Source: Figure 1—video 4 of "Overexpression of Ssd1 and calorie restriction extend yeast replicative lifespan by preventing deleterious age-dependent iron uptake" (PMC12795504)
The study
The authors trap single budding yeast (Saccharomyces cerevisiae) mother cells in microfluidic chips, film them through their replicative lifespan (the number of divisions before death), and test how the mRNA-binding protein Ssd1 and calorie restriction act on ageing.

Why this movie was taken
It follows one cell of a strain overexpressing GFP-tagged Ssd1 from the strong GPD1 promoter; other movies show a control cell with Ssd1-GFP under its own promoter. Green reports Ssd1-GFP. The caption says bright field, but the frames are green on black, so this appears to be the fluorescence channel, single panel; the matching bright-field view is probably a separate file. Imaging was at ×60 on a wide-field microscope, as z-stacks (5 steps over 8.5 µm) every 20 min for about 4 days; many file frames are repeats. The caption mentions numbers giving the division count, but none is visible in the two frames checked. No scale bar or clock is visible in them either.

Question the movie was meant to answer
How are the amount and distribution of overexpressed Ssd1-GFP in a mother cell over its lifespan, and do they change?

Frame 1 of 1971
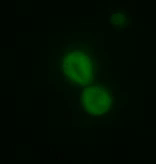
These budding yeast cells make Ssd1-GFP from the strong GPD1 promoter, so they carry more of this mRNA-binding protein than usual. From other work, Ssd1 binds mRNAs, many encoding cell-wall proteins, and holds back their translation; the kinase Cbk1 relieves this repression during bud growth, and under stress Ssd1 can join mRNAs in cytoplasmic granules. A mother cell divides asymmetrically, keeping ageing factors while her daughters are largely reset, and she dies after a limited number of divisions. Following one trapped mother tests whether she sustains this extra Ssd1 throughout life, and whether it stays dispersed or gathers into condensates.

At the start, Ssd1 is spread through the cytoplasm of two adjoining cells, with no distinct bright foci, which suggests that most of it is soluble; small granules could be lost in the wide-field blur. Each cell has a dimmer interior, elongated in one and fainter in the other, probably the vacuole, which excludes the protein, although the nucleus could contribute. The two cells are similar in size and brightness and meet at a narrow junction, so they may be a mother and a large bud or recent daughter, but one frame cannot show whether they are still connected or which is the mother. A separate, dimmer cell may contain less Ssd1 or lie out of focus.

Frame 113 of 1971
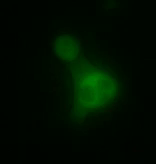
The lower of the original pair now looks like the trapped mother. She stays in place and enlarges over the first 3.7 hours, while her partner is lost from focus and then from view, probably displaced by flow or growing neighbours. Early in the interval a small, dimmer bud appears between the two. It first abuts the partner with a dark gap on the mother's side, so it is probably the partner's, although it soon fills the gap and touches both. A smaller, evenly labelled cell now lies nearby and could be a recent daughter; no bud neck is visible, and these frames cannot give a division count.

The mother keeps Ssd1 abundant and appears brighter, although light from blurred cells beside her contributes. Large rounded compartments now exclude the protein, probably enlarged or multilobed vacuoles, one of which may be the nucleus. They squeeze the cytoplasm into thick bands, so the brighter region between them is probably a deeper stretch of cytoplasm. It is broad and changes shape with the compartments, with no sharp focus to suggest an Ssd1 condensate.

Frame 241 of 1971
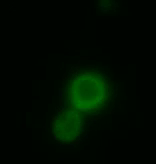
The trapped mother still carries abundant Ssd1 dispersed through her cytoplasm, and she is budding quickly. Several labelled neighbours crowd one side at first and then vanish together within one 20-minute step, too fast for fading, so flow or growth probably pushed them out. On her opposite side a blurred body sharpens into a separate cell with its own protein-free compartments, probably a daughter. That cell leaves, and one image later a slender, dimmer bud projects from the same place. It enlarges over the next 40 minutes into the pear-shaped body now beside her, so this is a new bud rather than a cell coming into focus.

The mother's compartments remodel repeatedly. One large one appears just after the clearance, several smaller ones follow, and now a single large rounded one leaves Ssd1 in a peripheral ring. Vacuole lobes fusing and dividing would explain this, although she may also rotate. She keeps her place and size across the clearance, so an exchange of cells is unlikely. The ring probably marks cytoplasm squeezed by the vacuole rather than recruitment to the cortex. She is no brighter than before, which weakens the case that her Ssd1 had risen. Apart from one faint speck just after the clearance, too weak to call a condensate, no Ssd1 foci appear.

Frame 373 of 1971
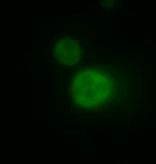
The mother is budding about every 65 to 80 minutes, a normal pace for a young cell, and her Ssd1 now briefly gathers into foci. The pear-shaped body leaves, then a slender bud grows out, a compact bright bud replaces it and enlarges, and after a bare image another rounded one follows, all on the same flank. Successive buds from neighbouring sites would fit axial budding, although the trap may leave few directions open. That flank is now empty. A slender body next points away from a different part of her surface and rounds into the smaller, separated cell now there, so she may have begun to bud elsewhere, or a passing cell settled.

While the third of these bodies is large, small sharp Ssd1 foci line the edge of the mother beside it. They are absent 20 minutes earlier and gone 20 minutes later, with no lasting change in her soluble signal. Condensates that form and dissolve within that time would explain this; a shift of focal depth could also hide or reveal them.

Her single large protein-free compartment proves temporary. One off-centre compartment, then several, replace it, now three. Yeast vacuoles are known to divide and fuse, partly to supply buds, although rotation could contribute and one compartment may be the nucleus. She shows no clear lasting change in brightness.

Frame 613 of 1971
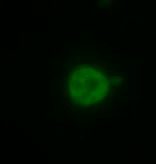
The mother keeps budding fast, but from another flank, and her Ssd1 repeatedly condenses into several foci. Bodies on her former flank do not return; instead a run of labelled bodies appears on a different side, each starting slender and attached, growing, and giving way to the next every 65 to 100 minutes. The slender bud now there is the latest. She may have rotated in the trap, whose gaps probably decide where buds can grow. The thin buds look dimmer, probably because they hold less cytoplasm in depth. The earlier neighbour blurs and disappears, so it probably drifted away.

In four separate images, bright compact foci appear in her, at first several along her edge, later two or three, some deeper. Each set is gone 20 minutes later. Several sharp foci inside one cell, with none in the daughters beside her, make stray particles unlikely and fit Ssd1 condensates that assemble and dissolve. Her soluble signal barely changes, so they hold a small share of her Ssd1. From other work, Ssd1 carries mRNAs to P-bodies under stress, and P-bodies become common in old mothers (PMC6097839); this mother shows foci while still dividing quickly.

Her outline now tapers toward the budding side, perhaps from repeated growth there or confinement. Her protein-free compartments keep changing, consistent with vacuole remodelling. She is slightly dimmer after a brief loss of focus, so a real fall in Ssd1 is uncertain.

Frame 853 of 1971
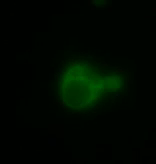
The mother's Ssd1 again gathers into bright condensates and disperses, twice in this interval. Soon after the previous view two foci appear in her, and 20 minutes later one larger, more intense focus lies beside the budding flank. The two may have fused, or one may have grown while the other dissolved. Her remaining cytoplasm is then about 15% dimmer than in the images on either side, while the daughter facing her is unchanged, which fits Ssd1 moving from the soluble pool into the condensate. By the next image the focus is gone and her cytoplasm recovers, consistent with rapid dissolution. About three and a half hours later two separate foci appear together and again vanish within 20 minutes. The daughters show no such foci, and the trigger is unknown.

She keeps budding from the same flank, but more slowly, about every 1.6 to 2.4 hours. Slender attached bodies grow into larger, separated cells, and her labelled cytoplasm now tapers into a broad bud, the clearest sign yet of a connection. Her protein-free compartments remodel again; one, probably a vacuole, now fills much of her side away from the bud. Her soluble signal falls by roughly a fifth over the interval, even in sharp images, although this compartment displaces cytoplasm, so a true loss of Ssd1 remains uncertain.

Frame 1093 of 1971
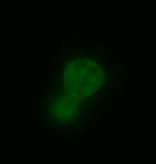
The mother is still dividing, about every two to three hours, but her bud site has moved. The cell on her old flank separates, then labelled bodies come and go twice at another part of her surface before the present one appears there. Her outline still tapers toward the old flank as this starts, which argues against simple rotation. The present body joins her at a narrow junction, probably the neck, and has its own protein-free compartment, perhaps an inherited vacuole. Ssd1 looks at least as bright in these buds as in her.

Single bright Ssd1 foci now recur in her and sometimes last into a second or third image. One sits at her edge away from the bud, and 20 minutes later one lies beside the bud instead, so it moved or was replaced. Another appears while the next bud is large, persists at her edge after that daughter leaves, and shrinks to a speck before vanishing. A third, faint and then intense, accompanies the departure of the following daughter. Between episodes her cytoplasm is smooth. Reversible condensates explain this better than passing particles, although foci sharp while she is blurred must lie at another depth. A faint spot now lies at the junction.

Her large vacuole gives way to several smaller compartments. She is dimmer than before, while much brighter cells pass by. That suggests she holds less Ssd1 than some cells, although repeated imaging could have bleached her GFP.

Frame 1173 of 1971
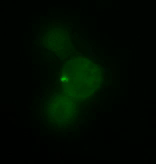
The mother completes one division and builds another bud at the same site, which supports the shift of bud site noted earlier. Her partner leaves abruptly, as expected for a daughter separating and washing away. After a bare interval, a faint bulge grows steadily there into a rounded, blurred body with a dimmer centre, perhaps a vacuole. No neck is resolved now, so separation is uncertain. The cells on her opposite side arrived suddenly, so they probably drifted in.

A bright, irregular Ssd1 focus now sits at her edge, away from the new bud, although none was visible 20 minutes earlier. It resembles the edge foci that came and went before, so a condensate is likely, but its position partly outside her outline also fits an adhering particle. Her cytoplasm is only about 5% dimmer, so the focus holds little of her total Ssd1. Her protein-free compartments keep remodelling, with no clear lasting change in Ssd1 level.

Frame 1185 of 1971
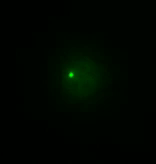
The mother still carries one bright Ssd1 focus 20 minutes later, now compact, round and well inside her outline, while she has hardly moved. Rounding would fit material coalescing into one body, but I cannot be sure it is the same focus. A particle lying above or below her could look the same, although the recurrence of such foci in her makes a condensate more likely.

Her remaining cytoplasm looks much dimmer, but her edges have blurred at the same time while the focus is sharp. She has therefore slipped out of focus, with the focus lying at another depth, and the dimming is no measure of recruitment. The focus itself amounts to a few percent of the signal she had before, so most of her Ssd1 probably remains soluble. Her vacuole boundaries are barely readable for the same reason.

Both adjoining cells, including the recent bud, are no longer visible. They had been about as bright as she was, so dimming alone does not easily explain their loss; they probably separated and washed away, although no separation was seen.

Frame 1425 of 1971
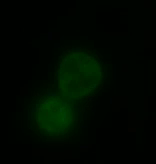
The mother has Ssd1 dispersed through her cytoplasm again, so the focus was temporary. Twenty minutes later it is gone and she is sharply bounded, then another bright, irregular focus sits on a different edge for a single image. After that she shows none for the rest of the interval, about seven hours, whereas foci had recurred every few hours before. Dissolution would explain the loss, and her lower soluble Ssd1 may make new condensates less likely to form.

Her divisions slow sharply. She stays bare for about three hours, then a faint, blurred extension emerges from one flank and becomes a progressively larger, rounder body over the next five hours, now with a small dim compartment, perhaps its vacuole. It grows smoothly without being replaced, so this is one slow bud rather than several quick ones. From other work, old mothers often lengthen their last cycles.

The body is now about a third brighter than she is, suggesting that her offspring retain ample Ssd1. Her own signal dims by about a quarter as her vacuole-like compartments reshape. Vacuole growth could displace cytoplasm and bleaching could contribute, so real loss is uncertain.

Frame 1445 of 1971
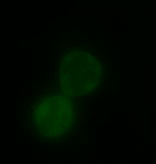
The mother and the body beside her stay together for another 40 minutes, and the body grows only modestly. It enlarges and elongates, matching her in size, and the same body persists throughout, which extends the slow division already under way. From other work, old mothers often divide slowly and make unusually large daughters. Their contact is close, but no neck or septum is resolved, so the daughter may already have separated.

Both cells rearrange the compartments that exclude Ssd1. The mother's two shift position, then give way to one broad central dim region with a thin cytoplasmic rim, probably through vacuole fusion or rotation. The body's small compartment gives way to larger dim regions, so its vacuole is probably expanding. Her dimming therefore need not mean lost Ssd1. The protein remains brighter in the body and dispersed in both cells, and no condensate re-forms.

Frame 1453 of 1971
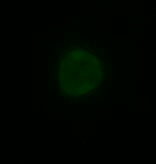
The mother has probably finished this slow division and released her large daughter. The brighter cell is present and unchanged early in the interval, then gone by the next distinct image, probably one 20-minute step later, while the mother holds her place. So abrupt a loss fits a detached daughter carried off by flow rather than fading, though the release itself falls between images. The mother's surface where they met is now rounded and unbroken, which supports completed cytokinesis. From other work, daughter-expressed enzymes digest the septum under the transcription factor Ace2, which Cbk1 activates; extra Ssd1 evidently does not prevent separation here.

The daughter takes her ample Ssd1 with her, while the mother keeps a similar, modest signal without condensates. Her cytoplasm now thickens at two opposite edges around a broad dim interior, probably as her vacuole shifts or she rotates slightly. No new bud is visible yet.

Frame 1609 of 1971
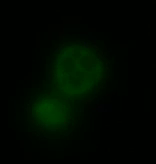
The mother enters another cycle and makes a bud again, so the slow division before it was not her last. Her cytoplasm first thickens at one corner, perhaps as her vacuole shifts, and a small bud then appears at that corner, within about an hour of losing the last daughter. It enlarges quickly at first, then slows while still clearly smaller than she is. It stays beside her for a little over four hours, again a slow cycle. Her tapered corner has now rounded off and a dim gap lies between them, so the daughter may have separated, though blur hides any neck.

Ssd1 fills the bud from its first appearance and becomes brighter there than in the mother, supporting ample inheritance or new synthesis, although the daughter's present blur makes comparison unreliable. The mother's broad dim interior gives way to several compartments, probably vacuole lobes, with Ssd1-containing cytoplasm between them. She enlarges slightly and shows no lasting loss of Ssd1. A faint arc near the junction appears only once, too weak to call a condensate.

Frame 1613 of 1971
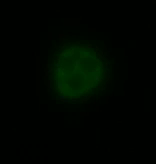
The mother has probably completed this second slow division and lost her daughter to the flow. The smaller cell leaves whole, most likely within one 20-minute imaging step, and no labelled remnant stays where it lay. Fading or lysis of such a bright cell should look different unless it was very fast, and the mother barely moves, so a general focus shift is unlikely. The dim gap noted before already hinted at separation, and this supports it, although the release itself is not seen.

The daughter carries her Ssd1 away, yet the mother's signal stays about the same, so little of it was light from her neighbour. Ssd1 remains dispersed in her, without condensates; the faint arc has not returned. Her lower vacuole-like compartment is now rounder and more distinct, and her cytoplasm looks slightly fuller at the corner that faced the daughter. Vacuole movement or slight rotation could explain this; no new bud is visible.

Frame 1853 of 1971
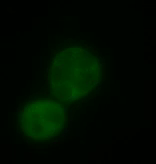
The mother goes through one more division and then grows another large bud, both from the corner that faced her last daughter, and late on her Ssd1 condenses again. A small bud emerges there within about half an hour, becomes a faint, blurred body and is lost after two and a half to three hours. She stays bare for about an hour and a half, then a second body emerges from her tapered corner and grows over three hours into the large cell now beside her. Her cycles remain slow, at about four to five hours. The second body now has its own vacuole-like compartments; no neck is resolved, so it may already have separated.

While that body is large, an Ssd1-rich patch appears in the mother, followed 20 minutes later by a broad, intense, rounded focus on her budding side, then by a small, very bright one at her edge, then by a speck elsewhere. These are her first bright foci in some twenty hours, and they fit condensates forming, moving or dissolving. The patch now near the budding corner is weaker and wedged beside a vacuole-like compartment, so it could be either a remnant or deep cytoplasm.

Ssd1 is brighter in the daughter than in the mother, which supports ample inheritance or synthesis, although its earlier faintness was partly defocus. The mother's own signal recovers modestly, so she has not simply run out of the protein.

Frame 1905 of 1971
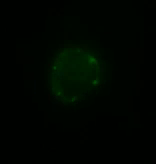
The mother's Ssd1 shifts from mostly dispersed to gathered in several persistent condensates, probably because her physiology is failing. By the first new image, the bright neighbour has gone, probably a daughter washed away, and the mother's cytoplasm is dimmer with peripheral foci. A rounded compartment also appears, outlined by Ssd1 with a dot over its centre, then changes and disappears; it may be a remodelling vacuole. Foci then accumulate around her edge, and two of them hold their places for about 80 minutes. She had several foci at once when young, but those were gone within 20 minutes. What is new is that they last, which also makes adhering particles unlikely.

In other work, Ssd1 under stress carries mRNAs to P-bodies, and most old mothers contain P-bodies, where Ssd1 is found (PMC6097839). Their rim position probably reflects a large vacuole confining cytoplasm to a thin layer. Dimming fits recruitment from the soluble pool, but breakdown, leakage from a dying cell or loss of focus could contribute. The patches and foci near the budding corner just before may have been the start of this. She forms no new bud, yet her outline stays intact, so death is unproven.

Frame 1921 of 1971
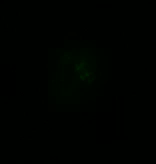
The mother has probably died. Her Ssd1 signal collapses within 40 minutes: it halves in one 20-minute step while the foci keep their positions around her edge, and in the next it halves again. The ring of peripheral condensates and the sharp cell edge are now gone. Only a faint haze remains over roughly her former area, with an irregular clumped patch in her interior, toward the side where the two strongest foci lay.

Leakage through a ruptured membrane would empty the soluble pool, but the condensates fade along with it. That suggests they dissolved, were degraded or lost fluorescence. If her large vacuole burst, its proteases could destroy Ssd1-GFP, and acid could also quench GFP. The patch may be collapsed cytoplasm holding aggregated Ssd1.

A focus shift could remove some signal, but she fades in place with her foci still recognisable in the first step, and loss from the trap would be more abrupt and leave no haze. Only the bright-field view could confirm lysis. Still, this sudden loss supports reading the lasting foci as a sign of terminal failure, unlike the earlier foci that came and went.

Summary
Ssd1 binds mRNAs, many encoding cell-wall proteins, and holds back their translation. This mother overexpresses Ssd1 while she repeatedly divides, sheds daughters and ages. Each image is held for ten file frames, so at one image every 20 minutes the movie spans about 66 hours, not the full four days.

Early on (frames 1–613, 0–20 h), Ssd1 is abundant and excluded from compartments that are probably vacuoles. She buds every 65 to 100 minutes, first mostly on one flank and then on another. From frame 317 (about 10.5 h) to frame 1205 (about 40 h), bright Ssd1 foci appear in roughly one image in five, often two or more at once, and nearly always vanish within 20 to 40 minutes. Meanwhile her cycles lengthen to about two or three hours and her bud site moves again. From frame 1217 to frame 1805 (about 40–60 h), Ssd1 stays dispersed and she makes large daughters slowly, at about four to seven hours each, at least two of which leave abruptly (by frames 1453 and 1613). Bright foci return around frame 1825 (61 h), and by frames 1865–1905 (62–63.5 h) several persist around her edge. By frame 1921 (64 h) her signal has collapsed, and only faint haze remains to the end, probably marking death.

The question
The movie answers this partly. Most of the mother's Ssd1 is soluble for most of her life, but its distribution is not constant. Short-lived foci recur from early life to about 40 h, are absent for about 20 h, and return as lasting, multiple condensates just before the signal collapses. In the control movie, with Ssd1 under its own promoter, no comparable foci stand out from the noise.

The amount appears to fall. Her cytoplasmic signal is steady until about frame 613, then declines gradually to less than half by frames 1425–1613, with a modest late recovery near frame 1853. The comparisons between neighbouring views were too close together to show this. Her radius grows by more than half, so dilution and vacuole expansion may account for much of it; lower expression and bleaching could contribute. The control mother does not dim over her life, which argues against ageing or imaging alone, but the two movies may differ in exposure and display. Daughters dim less than she does. One cell without calibration cannot settle this.

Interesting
1. Condensates before old age may be reversible. Foci form and vanish at least ten times while she keeps dividing, and once her soluble signal dips by about 15% with a focus and recovers without it while her daughter is unchanged (frames 645–665). Another movie of an ageing cell of this strain shows condensates fusing, as liquid-like bodies do. Confidence is moderate, because focal depth also changes between images. Test with full z-stacks, faster imaging and a P-body marker such as Dcp2 or Edc3.

2. Condensation may depend on Ssd1 concentration. Foci are common while her signal is high and disappear as it falls, which fits a threshold for condensation, until something different makes them return near death. Confidence is low. Test by titrating Ssd1 in cells of the same age and scoring foci.

3. Lasting Ssd1 condensates may mark terminal failure. They precede the signal collapse by about two hours, perhaps reflecting energy loss or cytoplasmic acidification. P-bodies containing Ssd1 are known in old mothers (PMC6097839). Confidence is moderate for the sequence and low for the cause. Test with ATP and pH sensors, a viability dye and matched bright field across many cells, including Ssd1 at its native level.

4. Late daughters look brighter than their mother (frames 1445, 1609, 1853), whereas early ones looked dimmer (frames 217, 605). Late daughters are larger and so deeper, and they may receive or make Ssd1 at higher concentration while her cytoplasm is diluted or displaced by vacuoles. Confidence is moderate for the appearance and low for the concentration. Test with a vacuole-membrane dye, a second cytoplasmic fluorophore from the same promoter, and volume-corrected measurements before and after separation.

